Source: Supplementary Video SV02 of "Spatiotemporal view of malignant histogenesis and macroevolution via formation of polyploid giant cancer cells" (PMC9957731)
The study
The authors use long-term time-lapse imaging of a patient-derived human high-grade serous carcinoma organoid line (MDA-HGSC-2414) to follow membranes, nuclei, spindles and cell cycle as organoids develop. They sort the organoids into two types, type 1 and type 2, by their structure.

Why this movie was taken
It follows dissociated single cells, apparently untreated, in 3D Matrigel culture. Section 1 (field P1) is the type 1 example; Section 2 (field P2) is the type 2 example. Four panels: top left, merge of LCK-GFP (plasma membrane, grey) and H2B-mCherry (chromatin, magenta); top right, phase contrast; bottom left, H2B-mCherry and bottom right, LCK-GFP, both colour-coded by intensity (scale 0 to 65535). Clock in hours:minutes:seconds; the first frame reads 0:30:00 (Section 1) and the last 119:15:00 (Section 2). The sections are separate recordings, so the clock is expected to restart. Frame interval not stated. Scale bar 50 µm; magnification differs between sections. A red arrowhead marks a cell in Section 1.

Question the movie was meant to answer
How do the nuclei and plasma membrane of a single starting cell and its descendants behave over several days, and does this differ between the two organoid types?

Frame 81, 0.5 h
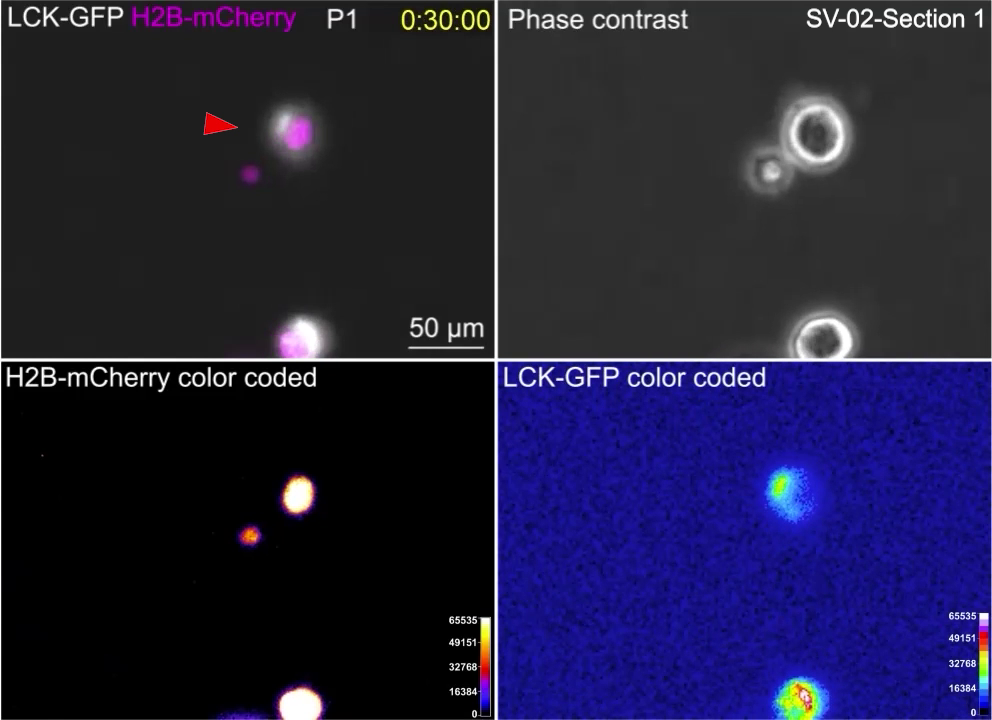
The system is a set of single cells from a patient's high-grade serous ovarian carcinoma, separated from one another and embedded in Matrigel, a laminin-rich matrix that can support regrowth into organoids. In general, a founder cell must survive loss of its neighbours, re-engage matrix through integrins, divide, and keep its daughters attached. In other epithelia, descendants may then polarise around a lumen or pack into a solid mass. LCK-GFP, anchored by lipid groups, reports plasma membrane and some internal membrane, while H2B-mCherry follows chromatin through division or death. Together they test whether type 1 and type 2 organoids differ from the first divisions onward.

At 0.5 h, the marked founder is still alone and rounded, as expected after dissociation has removed its adhesions. Its single oval, smooth-edged nucleus suggests interphase, although the H2B signal is too saturated to show chromatin texture. The nucleus sits off-centre, and LCK-GFP is concentrated on the opposite side, so the cell is already asymmetric. That patch could be a Golgi or endosomal pool, or folded surface membrane; it does not establish apical-basal polarity. A second, LCK-GFP-richer cell lies apart. The small neighbouring body has weak H2B and no detectable LCK-GFP, so it is probably a dying cell or fragment.

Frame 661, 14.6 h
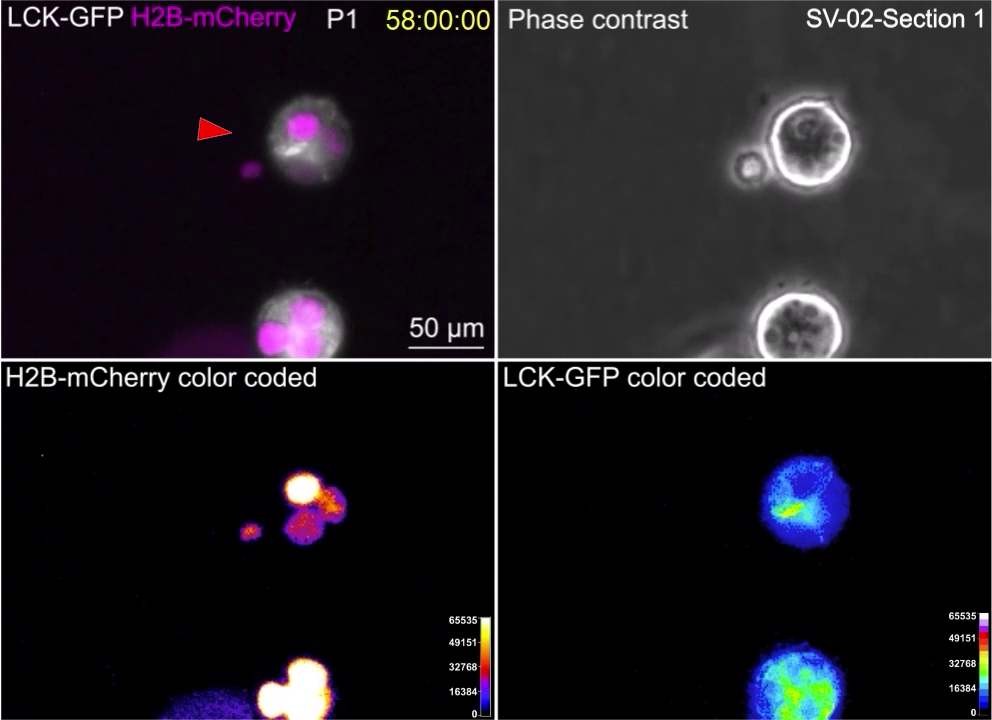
By 58 h on the movie clock, the marked founder has survived isolation and become a small, cohesive cluster through three divisions that can be seen. Its nucleus turns coarse and ragged at 17:30 as chromatin condenses, and two overlapping nuclei replace it by 18:30. Its daughters divide about a day later, out of step: one holds two separating chromatin bars at 41:45, and the H2B-richer one an edge-on metaphase plate at 46:15. Four nuclei are distinct at 47:15; only three profiles show at 58 h, probably because two overlap in the saturated one.

The founder's off-centre LCK-GFP patch spreads evenly through the cell at 17:30 and is back an hour later, and the cell dividing at 46:15 shows the same dispersal. An internal Golgi or endosomal pool would do this, since the Golgi is dispersed in mitosis and rebuilt in each daughter [PMC8834581]. A thin LCK-GFP line separates the first two daughters from about 38 h and further contacts follow the later divisions, so cytokinesis is partitioning the cluster rather than leaving a multinucleate cell. At 58 h the signal is richest between the nuclei; an early apical site is possible, but no lumen is clear.

The cluster has widened from about 40 to 55 µm and stays round between divisions, so growth accompanies division. The neighbouring founder also gains nuclei, while the small body does not grow.

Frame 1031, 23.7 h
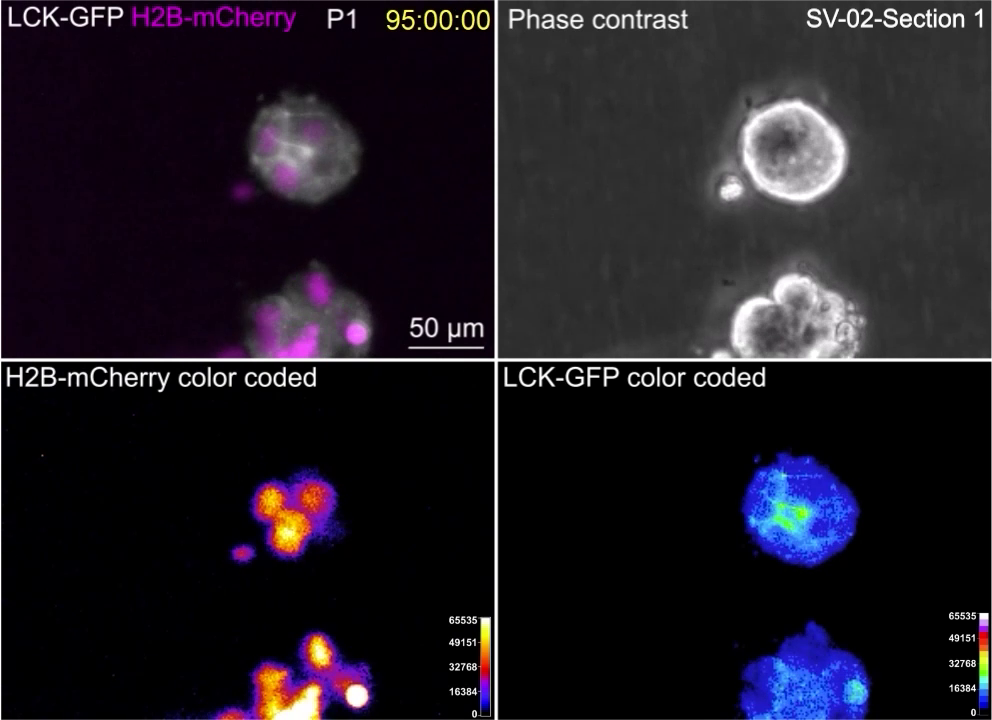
By 95 h on the movie clock, the marked founder's descendants form a larger, still cohesive epithelial cluster, about 70 µm across, after at least three more visible divisions. At 65:15 the dimmest nucleus has become two small, compact chromatin masses about 26 µm apart, and the cluster bulges along their axis, as when an anaphase cell elongates. Condensed, plate-like chromatin follows at 68:00 and 72:30 in other cells, replaced within an hour by ordinary nuclei. By lineage about seven nuclei should now exist, so the four or five distinct at 77 h, with haze beside them, are an undercount. The very H2B-rich profile present at 58 h simply separates into two nuclei by 63:30, without condensation, so it was an overlap.

LCK-GFP evens out inside each dividing cell and the membrane-rich junction returns afterward. By 77 h partitions radiate from this central junction, showing daughters that meet at a shared core, a plausible apical site with no open lumen resolved. From 73 to 95 h the cluster widens with no mitotic figure caught, so cell growth probably dominates.

The neighbouring cluster behaves differently: a nucleated lobe appears against it by about 70 h, from a budding group or an arriving neighbour. By 89 h it is irregular, with surface fragments and a compact, intense H2B body whose persistence at 95 h favours a dying cell over mitosis.

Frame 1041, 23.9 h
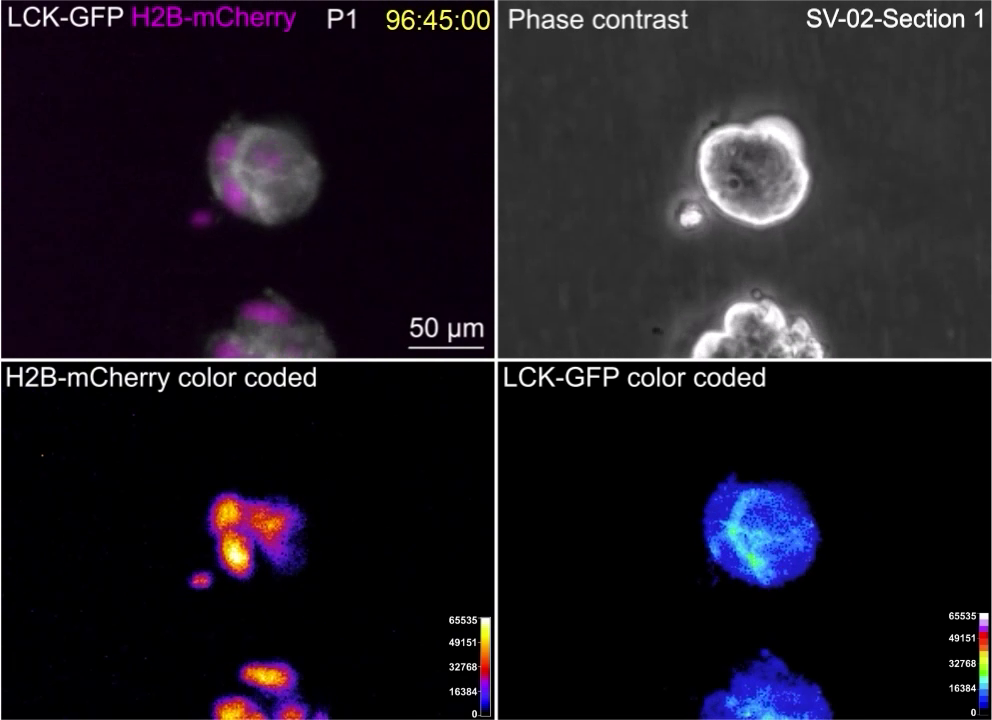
The marked founder's descendants are rearranging within an intact cluster, and one large cell is probably rounding, perhaps to divide. By 96:45 two nuclei line up along one flank, while the third becomes dimmer and more diffuse on the opposite side. The LCK-GFP-rich central junction is lost; an arc remains on the inner side of the two nuclei, and LCK-GFP is spread thinly and evenly through the large territory beyond it. The founder and its daughters showed the same even spread when they divided, so the arc more likely borders a rounding cell than an early cavity; the dim nucleus overlapping that territory also argues against a lumen. No condensed chromatin is in focus, so entry into mitosis is unproven.

The whole field jumped between 95:00 and 95:45, so tilt or refocusing may contribute to the new view and limits what can be said about cells sliding.

A phase-bright lobe now bulges from the once-smooth surface, as local cortical weakening or a rounding cell would produce. Width stays near 73 µm, so this is remodelling rather than growth. The neighbour's compact H2B body is out of view after the jump, so its fate is unknown.

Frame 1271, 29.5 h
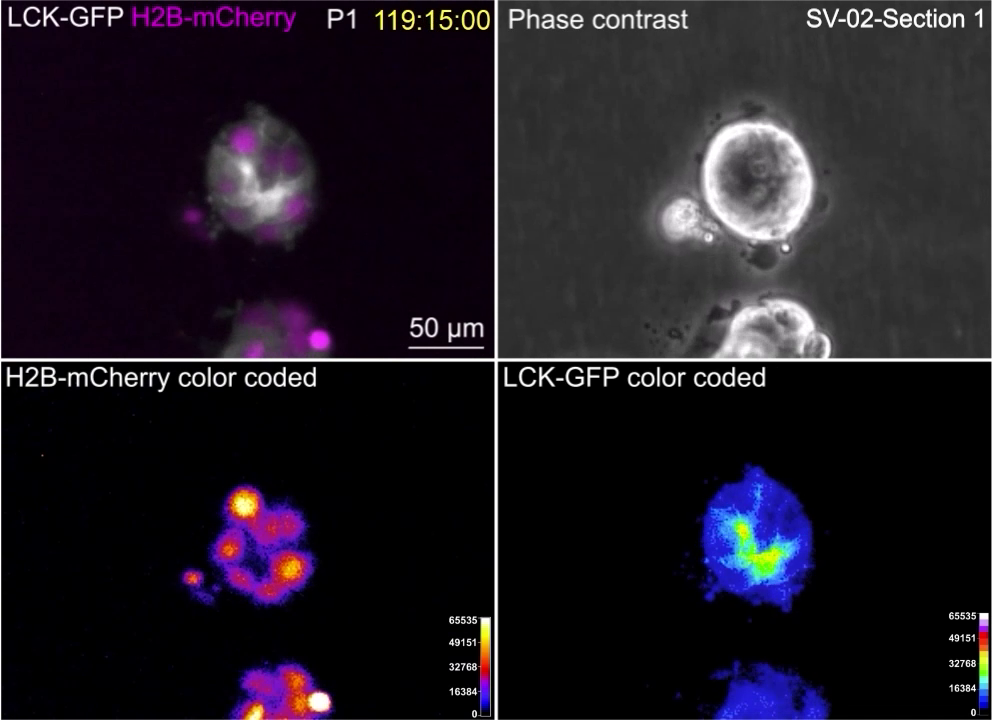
The marked founder's descendants keep dividing while they organise radially, with nuclei around the outside and membrane concentrated in the middle. At 98:30 two small, dim, separate H2B bodies lie in the large territory behind the 96:45 arc, and by 99:30 partitions and a bright central star have formed, so that arc probably bordered a dividing cell, not a cavity. One of the H2B-rich pair then condenses into an oblique plate at 105:45 and is replaced by two smaller bodies by 106:45. At 114:45 an edge-on plate crosses a rounded cell beside the core and is gone an hour later. By 119 h about six or seven nuclei in focus ring an H2B-poor centre.

LCK-GFP follows this cycle. The star of 99–104 h becomes a bar by 112 h, spreads through the cell dividing at 114:45, then regroups as a V. The core is therefore rebuilt as its cells divide, as expected if daughters turn apical surfaces inward; folded contacts could look similar, and no open lumen is resolved.

The cluster stays about 73–78 µm across, so cells mostly subdivide existing volume. The surface lobe is gone by 100 h, and vesicles and an H2B speck lie outside, probably shed debris. The small body swells without nuclear growth, consistent with a disintegrating corpse. The neighbour's compact H2B body is back at its edge at 97:45 and persists to 119 h, too long for ordinary mitosis and probably pyknotic.

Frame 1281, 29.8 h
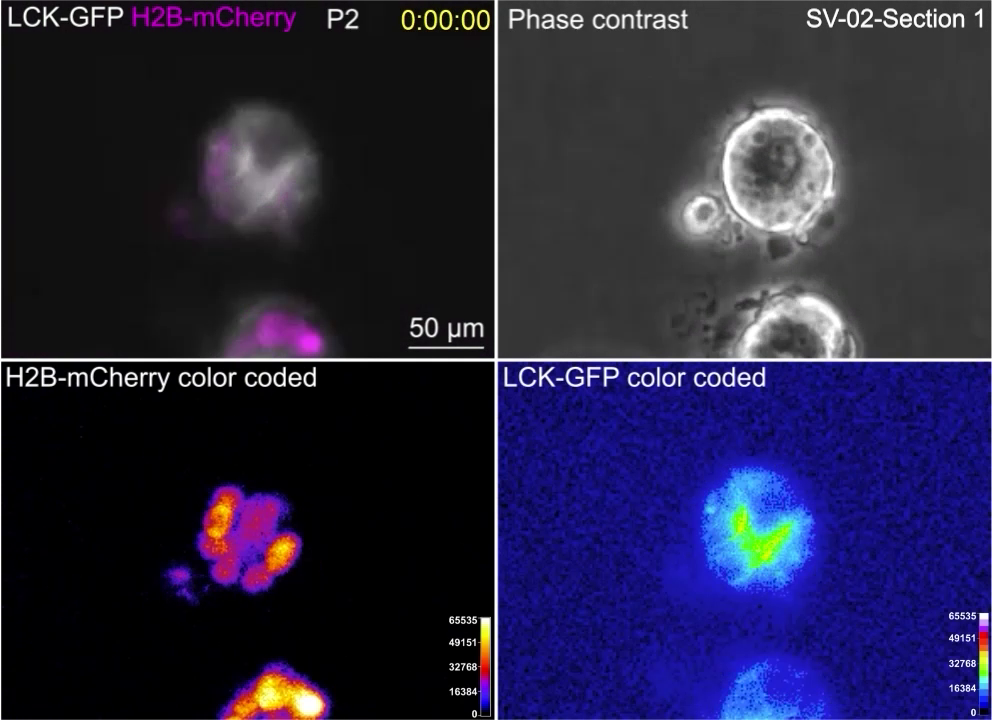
The marked founder's cluster keeps its architecture across a break in recording. The clock restarts and the label becomes P2, but the same V-shaped LCK-GFP core, attendant small body and neighbouring cluster show that this is the same organoid, still in Section 1. P2 here therefore looks like a second imaging period, not the type 2 example, and the gap's length is unknown.

Persistence of the V suggests a stable junctional or apical domain. About five or six nuclei surround or overlap it, two now elongated along opposite flanks. A dim nucleus sits in the notch of the V, so the core may be apposed membranes folded around cells, not the wall of a lumen. Raised LCK-GFP background prevents intensity comparison.

The neighbour has rounded into a smoother outline, probably through compaction, while a compact H2B body remains at its edge, again favouring pyknosis. The small body is now ring-like, consistent with continued degeneration.

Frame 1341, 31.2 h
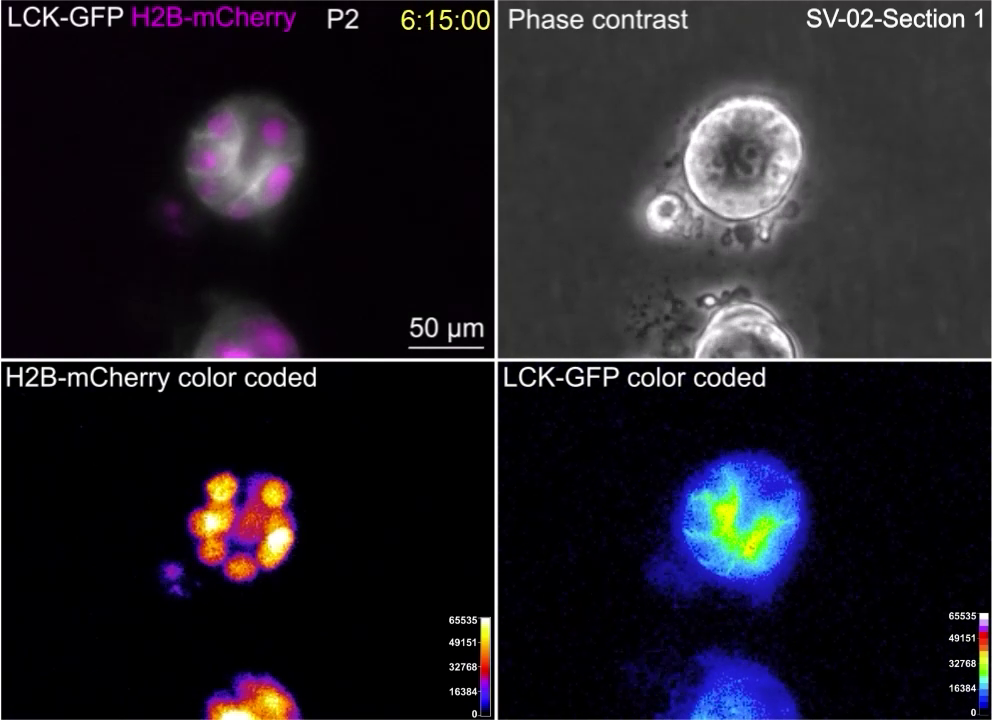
The marked founder's descendants hold a stable radial arrangement over these six hours, with no visible division. Their V-shaped LCK-GFP core persists, and finer membrane partitions now run from it to the surface between nuclei, as expected for wedge-shaped cells meeting at a shared centre. About six nuclei ring the core, with a dimmer one still overlapping the notch. That again favours closely apposed membranes, perhaps an early apical domain, over an open lumen.

The nuclei sharpen and brighten together, along with the core, while background falls. This points to settling focus or cluster tilt rather than new reporter synthesis or mitosis; no condensed plate or separating chromatin is seen. The elongated nucleus noted earlier on one flank now looks like overlapping round nuclei.

Width stays near 75–78 µm, so there is little net growth. The small body remains ring-like and inert. The neighbour slips partly out of view, so its compact H2B body can no longer be followed.

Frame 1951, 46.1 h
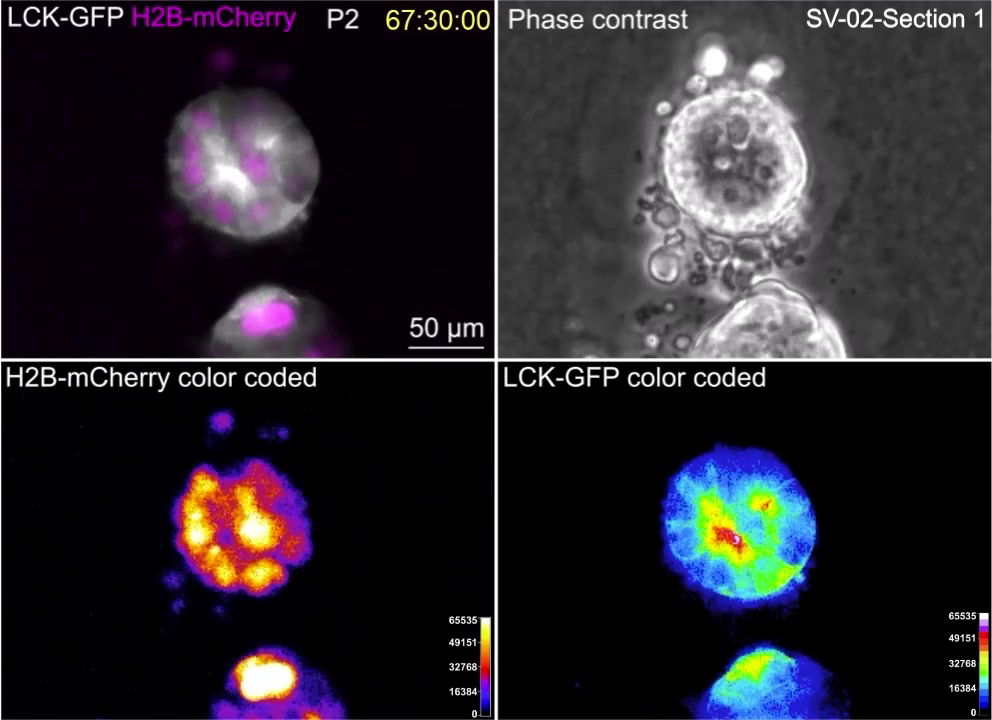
The marked founder's descendants have resumed net growth: the cluster widens from about 78 to 95 µm while staying smooth and round, roughly doubling in volume if spherical. Division drives part of this and is now visible. About eight nuclei ring an H2B-poor centre at 16 h. A clumped, irregular chromatin figure appears on one flank at 20:45, a coarse, condensing nucleus at 25:15 gives way to bar-like chromatin at 26:00, and at 60–61 h one cell holds a clear plate beside the core while parallel bars on another flank suggest anaphase. Nuclei then crowd and overlap.

The V-shaped LCK-GFP core becomes a band, then a compact hub, saturated in places from about 35 to 57 h, with partitions radiating to the surface. Wedge-shaped cells are probably concentrating apical membrane there. By 67.5 h there are two unequal foci, perhaps separate apical sites or one folded surface in section; an open lumen is still unproven.

A nucleus beside the core becomes intensely H2B-rich at 34:15 and breaks into several fragments by 35:00. These gather in the centre next to phase-bright granules and shrink to a compact body that lasts beyond 46 h. Cell death, perhaps after a failed division, fits best, and its membranes could add to the hub's signal. H2B-positive, phase-bright bodies outside by about 57–60 h suggest shed dying cells too. The neighbour's large, saturated H2B profile could be overlapping nuclei or a polyploid one.

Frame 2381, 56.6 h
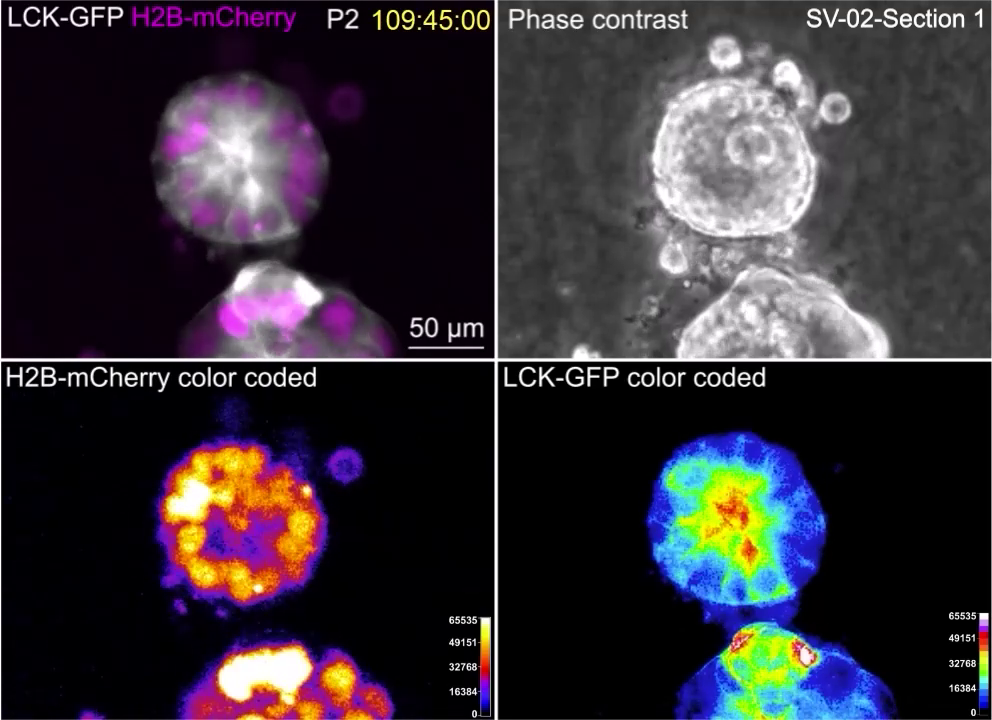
The marked founder's descendants keep proliferating as a polarised-looking rosette: the cluster widens from about 95 to 110 µm, and roughly ten or more nuclei ring an H2B-poor centre. On one flank chromatin draws into two short bars at 72:45 and compact, rounded bodies follow by 73:45, probably new daughters. A large, saturated nucleus next to the core stays round until 75:30, condenses into a long bar at 76:30 and a curved band at 77:15, and is gone by 78:15, so this cell probably divided beside the core. In intestinal organoids nuclei likewise move apically to divide [PMC5702049]. The curved band could be a tilted plate or a multipolar figure.

On the opposite flank a saturated ball at 78:15 splits into unequal pieces by 79:00, one ending outside the outline, which favours death over division. Two small, bright H2B bodies near the core persist for a day or more and are probably pyknotic.

The two LCK-GFP foci merge into one star by 78–89 h, then spread and become uneven again, favouring one folded central surface over separate apical sites. Partitions still reach the periphery. A phase-visible ring about 30 µm wide lies beside the core without a matching LCK-GFP border or H2B gap; a vacuole or small lumen are both possible.

Outside, a compact H2B body fades into a ring over 28 h, probably a degenerating shed cell. The neighbour's saturated profile becomes multilobed, favouring overlapping nuclei, while its LCK-GFP concentrates in two patches.

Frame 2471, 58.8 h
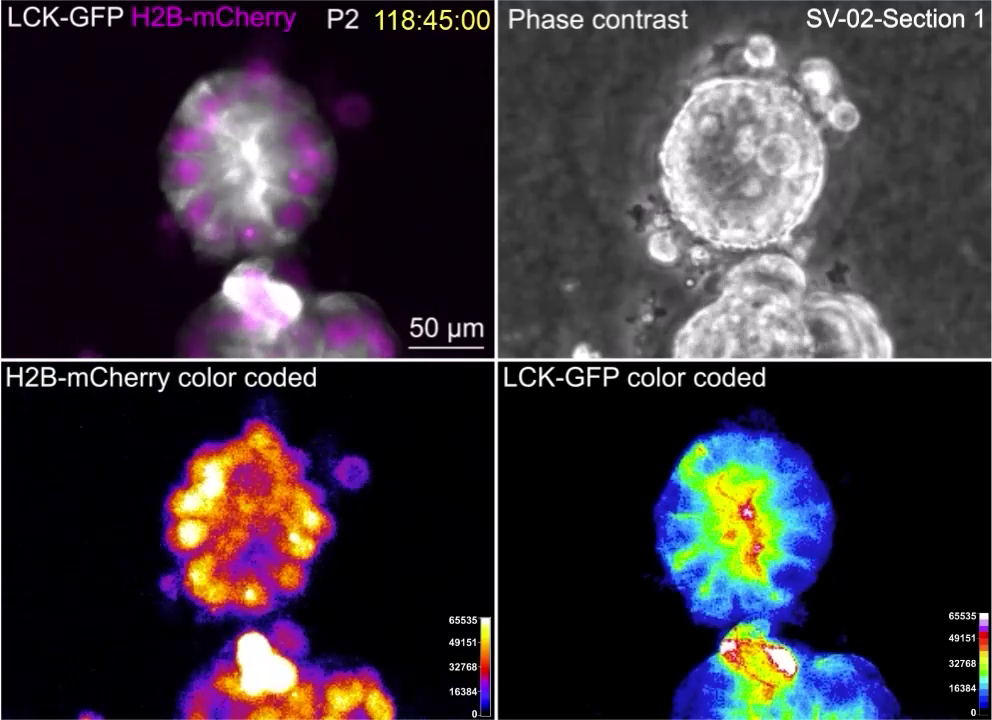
The marked founder's descendants are tightening their rosette. LCK-GFP contracts from a broad star with two foci into a narrow, continuous seam, now locally saturated, with sharper partitions fanning out to the surface. The seam supports one shared central surface, probably closely apposed apical membranes, rather than an open lumen. Nuclei line the periphery as wedge-shaped cells would require, though blur still hides an exact count. The cluster lengthens along the seam while barely widening, so shape change exceeds growth.

A peripheral nucleus brightens at 114–116 h and then fades; division or focus could explain that. A compact H2B speck persists for all nine hours, favouring pyknosis over mitosis. The phase-visible ring remains and smaller round bodies join it by 118:45, but the ring does not match the H2B-poor patch or an LCK-GFP border, so vacuoles are more likely than lumens.

The neighbour becomes more lobed. Its LCK- and H2B-rich cells compact into one protruding cap, possibly a high-expressing subclone, budding or being extruded.

